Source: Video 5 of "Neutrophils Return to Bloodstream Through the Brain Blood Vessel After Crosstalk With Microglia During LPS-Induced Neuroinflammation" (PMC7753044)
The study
The authors use two-photon intravital microscopy through a cranial window in living, anaesthetised mice to watch neutrophils and microglia in the brain during inflammation induced by lipopolysaccharide (LPS; 1.0 mg/kg intraperitoneally, daily for 2 days; imaging 6 h after injection).

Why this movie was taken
It is part of the section looking at microglia and neutrophils together in inflamed brain parenchyma. The mouse is CX3CR1-GFP/+, so microglia are green. Neutrophils are labelled red by intravenous PE-conjugated anti-Ly6G antibody. Blood vessels are labelled blue by intravenous CF405M-conjugated lectin (wheat germ agglutinin). Single panel, with a colour key below the image. The methods give stacks of 1 µm steps over a depth of 40–50 µm, for 1 min. The printed clock runs from 00:00:00 to 00:30:00, read here as h:min:s (about 30 min); the paper does not state the clock format. Scale bar 40 µm.

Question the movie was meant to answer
How do microglia, including their processes, and neutrophils behave relative to each other over time in the inflamed brain?

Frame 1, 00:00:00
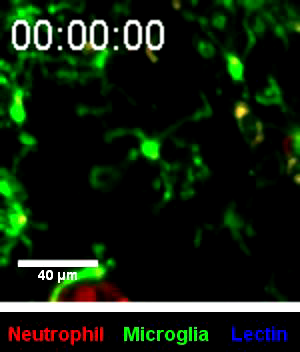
Microglia are the resident immune cells of the brain parenchyma: a fairly stationary cell body sends out branched processes that, in other intravital work, continually extend and retract to survey the tissue. Neutrophils normally stay in the blood, but systemic LPS activates endothelium and leukocytes, so neutrophils can adhere to vessel walls and sometimes cross into the brain. The experiment asks whether microglia respond to those neutrophils by contact, wrapping or engulfment, or whether the two move independently.

At the start, CX3CR1-GFP cells are spread through the tissue. The central microglion has a soma about 10 µm wide and several branches, some rather thick, so it remains ramified despite the LPS; its activation state cannot be judged from shape alone. Ly6G signal is confined mainly to the lower edge, with a little at the right edge. The lower patch spans roughly 35 µm, too wide for one neutrophil, and contains a brighter, neutrophil-sized part. An elongated GFP-positive cell curves along its border, which suggests a juxtavascular microglion or a perivascular macrophage, since CX3CR1 marks both. Lectin is not evident here, so whether these neutrophils are inside a vessel is unresolved. Small spots positive in both channels could be autofluorescent lysosomal material or ingested label, and are not proof of phagocytosis.

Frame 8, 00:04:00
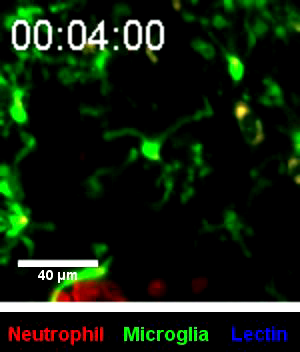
The neutrophils are exchanging within minutes, while the microglia stay anchored and only remodel their processes. Below the curved GFP-positive cell, Ly6G signal redistributes every minute yet keeps the same domed outline, as expected if neutrophils move and jostle inside a vessel, though lectin still does not confirm a wall. Two rounded, neutrophil-sized cells now lie beside this cluster. If they are the cells seen farther away a minute earlier, they are approaching it at roughly 20–35 µm/min, fast for crawling through tissue and more suggestive of travel along a vessel. Ly6G signal near the right-hand microglia peaks at 2 min and then disappears, so that encounter was brief.

The central microglion's soma holds its place. Its looped process, which never contained visible Ly6G, opens into a hook, and the left-hand microglion extends a branch by about 3 µm. These changes fit routine surveillance, with no clear turn toward neutrophils. Ly6G now overlaps the curved cell's edge, but superimposed depths could explain this without uptake.

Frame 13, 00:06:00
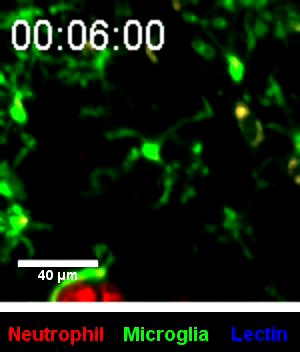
Neutrophils keep turning over at the domed site, while the microglia remain anchored and reshape only their processes. The two rounded neutrophils beside the cluster are gone within a minute. The cluster's Ly6G signal does not rise as they vanish, so they may have passed out of the field or imaged depth rather than joined it. By 6 min, Ly6G brightens into two bodies separated by a narrow dark gap, inside nearly the same domed boundary. Replacement or rearrangement of cells within a vessel probably explains this better than tissue invasion, but no lectin outlines a wall.

The curved GFP-positive cell extends a fine process away from the neutrophils, arching over several micrometres toward a neighbouring GFP-positive patch; true contact is uncertain. The Ly6G overlap at its edge weakens by 5 min and partly returns as the cluster brightens, so it follows the neutrophils outside and gives no sign of label building up inside the cell. The central microglion's hook curls back into a Ly6G-free loop while its soma stays put, consistent with ongoing surveillance.

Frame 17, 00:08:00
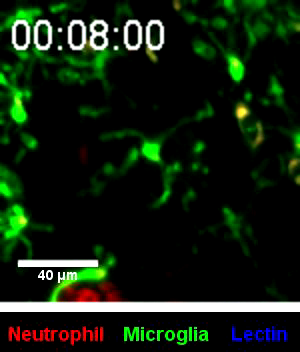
Neutrophils continue to turn over at the domed site, while neighbouring microglia adjust only their processes. By 7 min Ly6G forms a ring about 10 µm across beside a second bright body. This fits individual neutrophils whose surface carries the antibody around a dimmer interior. By 8 min the second body has dimmed and broken into smaller patches, so a cell probably left or changed depth, still within the same curved border.

The curved GFP-positive cell loses its fine arch within a minute, leaving a short, bulb-tipped stub and a separate patch. Any bridge was therefore brief, and retraction or a shift in depth could explain its loss. The cell body keeps hugging the neutrophils without visibly engulfing one.

A faint, elongated Ly6G signal strengthens left of the central microglion, perhaps a neutrophil in a capillary. The microglion's nearest process lengthens by about 2 µm to that side but stops roughly 10 µm short. Its lower branch keeps its reach and its loop breaks up. One small step cannot tell attraction from routine surveillance.

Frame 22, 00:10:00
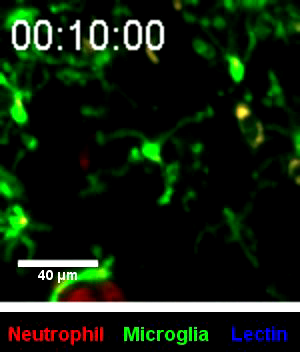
A microglial process is lengthening on the side where a faint neutrophil signal sits, while neutrophils keep rearranging beside the curved GFP-positive cell. The central microglion's upper-left process grows by about 2 µm and its blunt tip bends toward the faint Ly6G signal, still 8–9 µm away. The lower-left branch reorganises within about 3–5 µm of that signal without touching it, and its link to the soma thins; the lower branch becomes blunt. The Ly6G dims, then returns slightly lower. With no fixed target and a small step, attraction remains possible but unproven.

At the dome, by 9 min the Ly6G ring and fragments give way to one bright mass pressed against the curved cell. By 10 min it has dimmed into two bodies, with a dark gap reopening under most of that cell. Contact along this edge is therefore transient, and the neutrophils probably shift within a vessel. A little overlap remains farther along the edge, without evidence of uptake. The curved cell's stub becomes a short tapered process, again directed away from the neutrophils.

The lower-right microglion also grows without any Ly6G nearby: one branch lengthens by roughly 5–7 µm and another becomes a fine arc.

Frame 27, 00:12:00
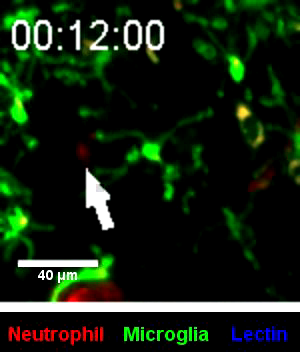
A neutrophil is now close to the central microglion's processes, the encounter the authors mark with an arrow. Its faint Ly6G signal shifts about 5 µm toward the microglion's upper-left process, and a smaller Ly6G spot, already present at 11 min, lies just beyond that tip and abuts it by 12 min. This could be one elongated neutrophil partly out of focus, or two objects. The process tip barely moves in these two minutes, so here the neutrophil does most of the approaching. The lower-left branch rejoins the soma by 11 min as a fork: one arm points toward the neutrophil and the other bends away, before the arrow hides part of it. Contact remains unproven.

Elsewhere, Ly6G appears within a minute beside the right-hand microglia, as an elongated body roughly 14 µm long plus patches at the edge. Its return after the brief 2-min visit suggests a repeatedly used route, probably a capillary. The lower-right microglion's fine arc fades to a faint trace and its long branch becomes discontinuous, so that outgrowth is unstable. The domed cluster brightens on one side without uptake by the curved cell.

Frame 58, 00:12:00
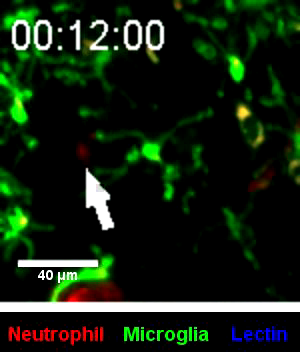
No new biological time passes here: the clock holds at 12 min and the cells keep their positions while the authors' arrow comes and goes, so nothing can be said about how long the encounter lasts. With the arrow briefly gone, the central microglion's lower-left branch can be seen in full. One arm reaches to within roughly 5 µm of the neutrophil's faint lower end, while the rest bends away and ends in an irregular, branched tip with no Ly6G around it.

The small Ly6G spot directly abuts the bulbous tip of the upper-left process, so touch is possible there, though objects at different depths could look the same. The neutrophil, about 7 by 9 µm, thus lies between two microglial branches, roughly 6 µm from the upper one. Neither wraps it or forms a phagocytic cup, an arrangement that probably reflects proximity during surveillance more than engulfment.

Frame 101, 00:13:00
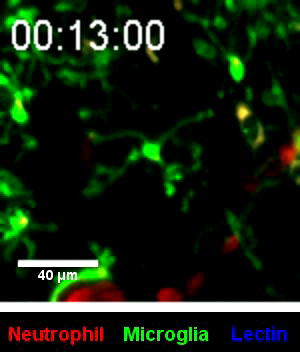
The central microglion now reaches toward the neutrophil while a wave of other neutrophils arrives elsewhere. Its upper-left process lengthens by about 4 µm in one minute, and the tip grows over the place where the small Ly6G spot already lay. Processes heading for laser damage in mouse cortex advance at about 1.6–2.6 µm/min (PMC6513965), so this is a brisk step. The neutrophil dims and stretches toward the same tip. Both partners therefore close the gap, and contact is more likely, though a difference in depth remains possible and no cup forms. In stroke, microglia have been filmed extending processes toward passing neutrophils (PMC5854356); one such step here suggests, but does not prove, attraction. Away from the neutrophil, the lower branch becomes more lobed and slightly shorter.

The wave appears within that minute. Two Ly6G-positive cells, one rounded and one elongated, lie beyond the domed cluster. Another sits beside a lower-right microglial branch, and a bright one abuts the GFP-positive cells at the right margin, with fainter bodies nearby. Together they trace a curved path of roughly 100 µm, probably a vessel, although no lectin marks it. The lower-right branch keeps its course, so the slight overlap there looks like passing proximity rather than capture.

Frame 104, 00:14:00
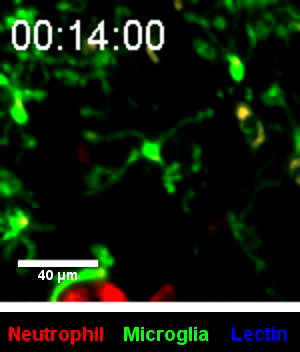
The wave of neutrophils largely clears within a minute, leaving the microglia in place. The bright cell at the right margin is gone and the GFP-positive cell it overlapped no longer carries Ly6G there, so that overlap was passing proximity or superimposed depth. The neutrophil beside the lower-right branch is also gone, leaving faint Ly6G about 10 µm away. An elongated neutrophil now lies nearer the domed cluster, whose adjoining side brightens sharply. If the two cells seen beyond the cluster both advanced, they covered roughly 15–30 µm, again suggesting vascular transport.

At the central microglion, the neutrophil becomes more compact and its edge withdraws to about 4 µm from the upper-left process. The process does not withdraw with it: its tip advances almost 2 µm more, past the small Ly6G spot, which stays where it lay before the tip arrived. Because it was Ly6G-positive outside the process first, this spot is unlikely to be the microglion's own autofluorescence. It could be a neutrophil fragment, a thin extension of the cell, or label at another depth, so uptake is not shown. The lower-left branch keeps a closed, nearly Ly6G-free loop.

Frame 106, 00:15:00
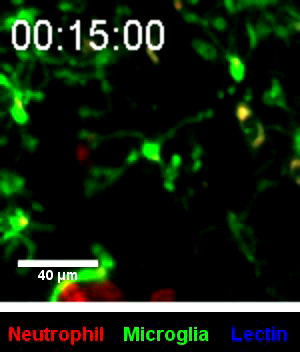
The central microglion's process now forks beside a neutrophil that lingers. The Ly6G signal strengthens at nearly the same place, with a faint extension toward the lower-left branch, so a cell pausing in a capillary or a small change in depth would both fit. The upper-left process advances another 2 µm, making about 8 µm since 12 min, and sends a short twig to the neutrophil's near side; both arms lie within about 1–3 µm of it. Growth and branching at this one site favour local probing, possibly drawn by the neutrophil, but neither arm forms a cup. The small Ly6G spot stays in place at the fork and dims, leaving open a fragment, part of the neutrophil, or an object at another depth.

In the domed cluster, Ly6G brightness switches to the side pressed against the curved GFP-positive cell, where overlap returns. Similar overlap has cleared within minutes before, so this is probably renewed apposition. The neighbouring neutrophil flattens at the field edge without joining the cluster, which weakens my suggestion that it was advancing toward it. The last clear Ly6G near the lower-right microglion is gone, and its long branch thins.

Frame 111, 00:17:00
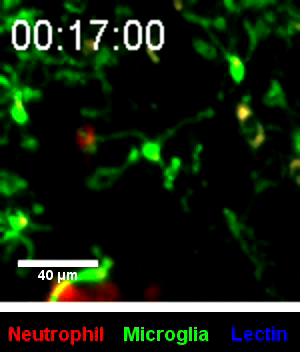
The neutrophil beside the central microglion now moves onto the tip of its upper-left process, the closest encounter so far. At 16 min its Ly6G signal dims and stretches along the fork. By 17 min it is brighter and roughly 10 by 13 µm, centred about 8 µm nearer the process, so the earlier pause was temporary. The forked tip hardly shifts and its GFP remains visible within the Ly6G signal, so this time the neutrophil does the moving, onto a process that had already grown toward it. Real contact is now more likely, though a neutrophil in a capillary above or below the process could look the same. The tip is smaller than the neutrophil and forms no closed cup, so engulfment is not shown. The lower-left loop becomes more compact and does not follow the neutrophil.

At the domed cluster, Ly6G overlap along the curved GFP-positive cell becomes a continuous band, suggesting tighter apposition with no sign of internalised neutrophils. The neighbouring neutrophil disappears at 16 min and a faint one is there at 17 min, fitting continued turnover.

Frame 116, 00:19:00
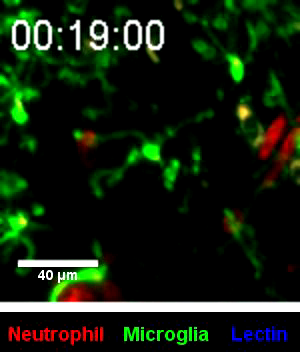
The central microglion now reaches past the neutrophil as well as touching or overlying it. The neutrophil stays on the upper-left process, compact and brighter at 18 min, then dimmer with a faint tail at 19 min. The process lengthens by a further 3 µm, and by 19 min a GFP-positive bulb about 5 µm wide stands on the neutrophil's far side, with the process still on the near side. Following the earlier growth toward this cell, that favours active probing or partial wrapping, but a process crossing above or below a capillary would look similar, and no closed cup forms. The lower-left loop opens into a hook.

A second wave of neutrophils arrives between 18 and 19 min. Parallel bodies over 20 µm long appear beside the right-hand GFP-positive cells, probably neutrophils stretched in small vessels or smeared by movement during the scan. Another overlaps the lower-right branch about 10 µm from where one sat at 13 min, which may mean a reused route.

At the dome, the continuous overlap disappears by 18 min and only partly returns, so the tighter apposition I suggested was brief.

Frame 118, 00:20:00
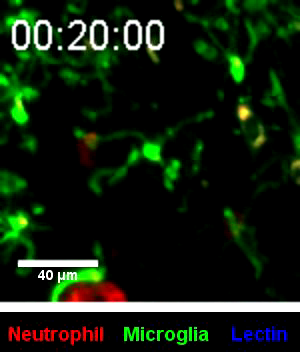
The second neutrophil wave clears the right margin within a minute, favouring brief transit there, probably through vessels, but one cell stays with the lower-right branch. The two elongated bodies vanish, while the nearby double-positive structures remain, so these are better explained by autofluorescence or older label than by uptake from this wave. The neutrophil on the lower-right branch dims by about a third but covers most of the same area, flanking the branch on both sides, so it has slowed or stopped rather than passed through. The branch holds its course and encloses nothing visible.

At the central microglion, the neutrophil dims and stretches, its Ly6G tail now clearer and about 10 µm long, pointing toward the lower-left branch. Its brighter end still overlaps the upper-left process. The GFP-positive bulb beyond it dims and flattens without losing reach or advancing around the neutrophil. This weakens the partial-wrapping idea: the neutrophil may be sliding past the process, perhaps along a capillary. The lower-left branch keeps its hook.

At the dome, Ly6G refills the side farther from the curved cell, whose overlap largely clears, again without engulfment.

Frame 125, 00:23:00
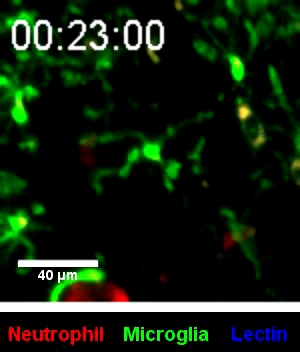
The neutrophil beside the central microglion stays draped across the upper-left process without being enclosed. By 21–22 min its Ly6G signal reaches both sides of the process over nearly 20 µm, as if the cell were stretched across it. By 23 min it is shorter and fainter, from partial departure or a change in depth. The GFP-positive bulb beyond it is lost and the process draws back by about 4 µm to a thin, flat tip, further weakening the partial-wrapping idea. Away from the neutrophil, the lower-left branch retracts its inner arm by roughly 5–7 µm, leaving a slender hook.

Ly6G persists faintly on the lower-right branch at 21 and 22 min, then brightens and crosses it over about 16 µm by 23 min. The simplest reading is a neutrophil that has lingered here since 19 min and come back into focus, although a second cell arriving is possible. It suggests slowing or arrest at this branch, without visible capture. A small Ly6G spot, perhaps part of a neutrophil, moves about 6 µm toward the dome.

At the dome, Ly6G dims by 22 min, then brightens away from the curved GFP-positive cell. That cell retracts its process by about 5 µm, without visible engulfment.

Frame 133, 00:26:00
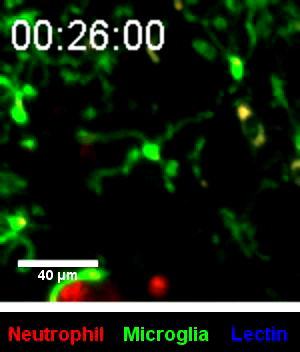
The neutrophil near the central microglion lingers without being enclosed, while others come and go. At 24 min its Ly6G stretches across the upper-left process; it then fades, leaving a faint patch beside the tip and slight overlap. GFP thickens into a bulb as the tip regrows about 2 µm, perhaps renewed probing, but no cup forms. If this is one cell, it has stayed nearby since about 8 min, suggesting an arrested neutrophil; fading fits departure, a change in depth or bleaching, and is not proof of uptake.

The neutrophil crossing the lower-right branch mostly clears by 24 min. A small Ly6G fragment then lies roughly 10 µm from the branch and moves about 4 µm farther away by 25 min, so at least part of the cell leaves rather than being retained. The branch splits into finer strands without visible Ly6G, so its remodelling outlasts the visit, though a link is unproven.

At the dome, Ly6G shifts toward the curved GFP-positive cell, dims, then brightens against it. This cell sprouts a bulb-tipped process of roughly 8 µm by 24 min, away from the neutrophils, then partly retracts it. By 26 min a rounded neutrophil about 10 µm wide appears beyond the dome, showing continued traffic.

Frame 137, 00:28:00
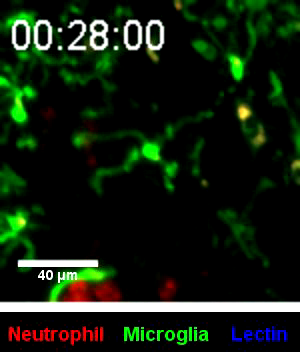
The neutrophil signal beside the central microglion returns as a thin strand instead of vanishing. At 27 min faint Ly6G runs about 20 µm across the upper-left process toward the lower-left branch, and by 28 min it has broken into spots above, on and below the process. The fading at 26 min was therefore not a lasting departure, and bleaching alone cannot explain it. A neutrophil stretched in a capillary, or several cells or fragments in line, would fit. The GFP-positive tip reaches 2–3 µm farther past this strand as a bulb, consistent with renewed probing, but it encloses nothing. Another faint Ly6G body drifts about 5 µm toward the left-hand microglion without touching it.

At the dome, a second neutrophil body fills in by 27 min. Overlap along the curved cell's edge appears and clears within a minute, again without uptake, while that cell's process extends roughly 5 µm along the dome's border. The rounded neutrophil stays put, then dims and shifts about 5 µm away from the dome.

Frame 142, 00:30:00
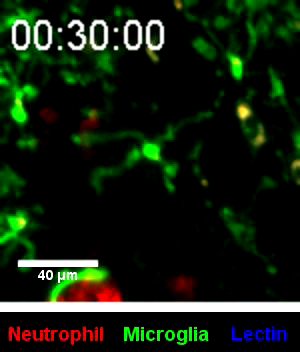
The recording ends with neutrophils still moving past anchored microglia and no engulfment visible. Beside the central microglion, the strand of Ly6G spots gathers into a compact patch above the upper-left process, while the part below it fades. It now abuts a separate small GFP-positive fragment and overlaps slightly there, so contact is possible but superimposed depth remains likely. The process tip shrinks from a bulb to a thinner end but keeps its reach, so its latest probing does not follow the neutrophil. The Ly6G body near the left-hand microglion brightens but stays separate.

The neutrophil beyond the dome moves another 7 µm or so away, at 3–4 µm/min. That is compatible with crawling, perhaps along a vessel wall, unlike the abrupt waves earlier. Within the dome, Ly6G brightens away from the curved cell, which retracts its process by about 4 µm as a small overlap returns.

The lower-right branch regrows a bulb-tipped end by about 4 µm, with no Ly6G nearby. Overall, the central microglion has lengthened one process by about 17 µm on the neutrophil's side, which fits local attraction on top of surveillance; a cause is not proven, and neither phagocytosis nor neutrophil entry into the parenchyma is established.

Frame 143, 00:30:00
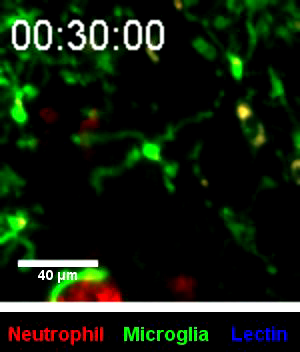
No biological time passes here: the clock holds at 30 min, and every microglial process and Ly6G-positive body is unchanged, so this is the last time point repeated. The stillness does not mean that neutrophils have arrested or that microglia have stopped surveying.

The held view leaves the final arrangement as it was. The central microglion keeps its thin upper-left process beside the Ly6G patch without a cup around it, and the curved GFP-positive cell still borders the domed neutrophil cluster with only a small overlap. Near the right-hand microglia, the double-positive bodies remain although no purely Ly6G-positive neutrophil is beside them. Similar bodies persisted after earlier waves cleared, so they are probably autofluorescent or older labelled material, though uptake before recording cannot be excluded. No lectin-marked wall is visible, so whether the neutrophils are inside vessels stays unresolved.

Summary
Microglia survey the inflamed brain by remodelling their processes around a fixed soma, while neutrophils come and go around them. The central soma shifts by less than 2 µm in 30 min. Neutrophils change position continually beside a curved GFP-positive cell, keeping a domed outline that suggests a vessel. Brief waves at 13 and 19 min mostly clear within about a minute, but Ly6G stays on the lower-right branch from 19 to 24 min. Near the central microglion, faint Ly6G gathers from 7–8 min. The upper-left process begins to lengthen then, and grows fastest from 12 to 15 min (about 8 µm, 4 µm of it in one minute), covering a Ly6G spot that lay ahead of it. It forks beside the neutrophil at 15 min, and the neutrophil moves onto it by 17 min. The process reaches past the cell at 19 min, draws back about 4 µm by 23 min and regrows. Its reach rises from about 24 to 41 µm overall. No neutrophil is visibly enclosed.

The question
The movie answers this partly. Microglial somata stay put while processes extend, fork and retract, and neutrophils approach, overlap, linger or leave. The clearest encounter is at the central microglion's upper-left process (7–30 min, especially 13, 15, 17, 19 and 23 min), where process and neutrophil each do part of the approaching. Of this cell's main branches, only that one shows a large net gain: the lower branch shortens by about 5 µm, and the others end near their starting reach. This favours local attraction, as filmed in stroke, where microglia extend processes toward passing neutrophils (PMC5854356), and the authors describe elongation toward a contact point in a companion movie. It is still one process without a test of cause, and a lower-right microglial branch also grew with no Ly6G beside it. At the dome, apposition comes and goes (10, 17, 20 and 27 min). True contact and neutrophil location remain unresolved, because the image may superimpose depths and no lectin-marked wall is visible. Phagocytosis is not shown.

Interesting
1. The curved GFP-positive cell borders the neutrophil dome throughout. It may be a juxtavascular microglion or perivascular macrophage at a site of neutrophil adhesion. Confidence is high for the position, low for identity. P2RY12 and CD206 staining with a reliable vessel label would test it.

2. Ly6G lingers at two microglial branches, the central upper-left process (about 7–30 min) and the lower-right branch (19–24 min), while other neutrophils pass within a minute. These could be cells arrested in capillaries, cells held by contact, or several in succession; in stroke, neutrophils touching microglia were nearly immotile, and those in capillaries were more elongated (PMC5854356). Confidence is moderate for persistence, low for single-cell identity and cause. Faster imaging with sparsely labelled neutrophils and a plasma dye would separate these, and ablating the process or blocking P2Y12 could test whether microglia affect the stalling.

3. A double-positive spot about 3 µm wide, roughly 30 µm from the central soma, is barely detectable before 15 min and then brightens several-fold in both channels until 30 min without moving. It could be neutrophil debris, or an autofluorescent granule carried into the imaged depth; microglial lysosomes hold autofluorescent granules even in young mice (PMC8973892). Older double-positive bodies stay steady, so a shift of the whole field is a poor explanation. Confidence is low about its origin. Spectral imaging, unlabelled controls and a genetic neutrophil reporter would test it.

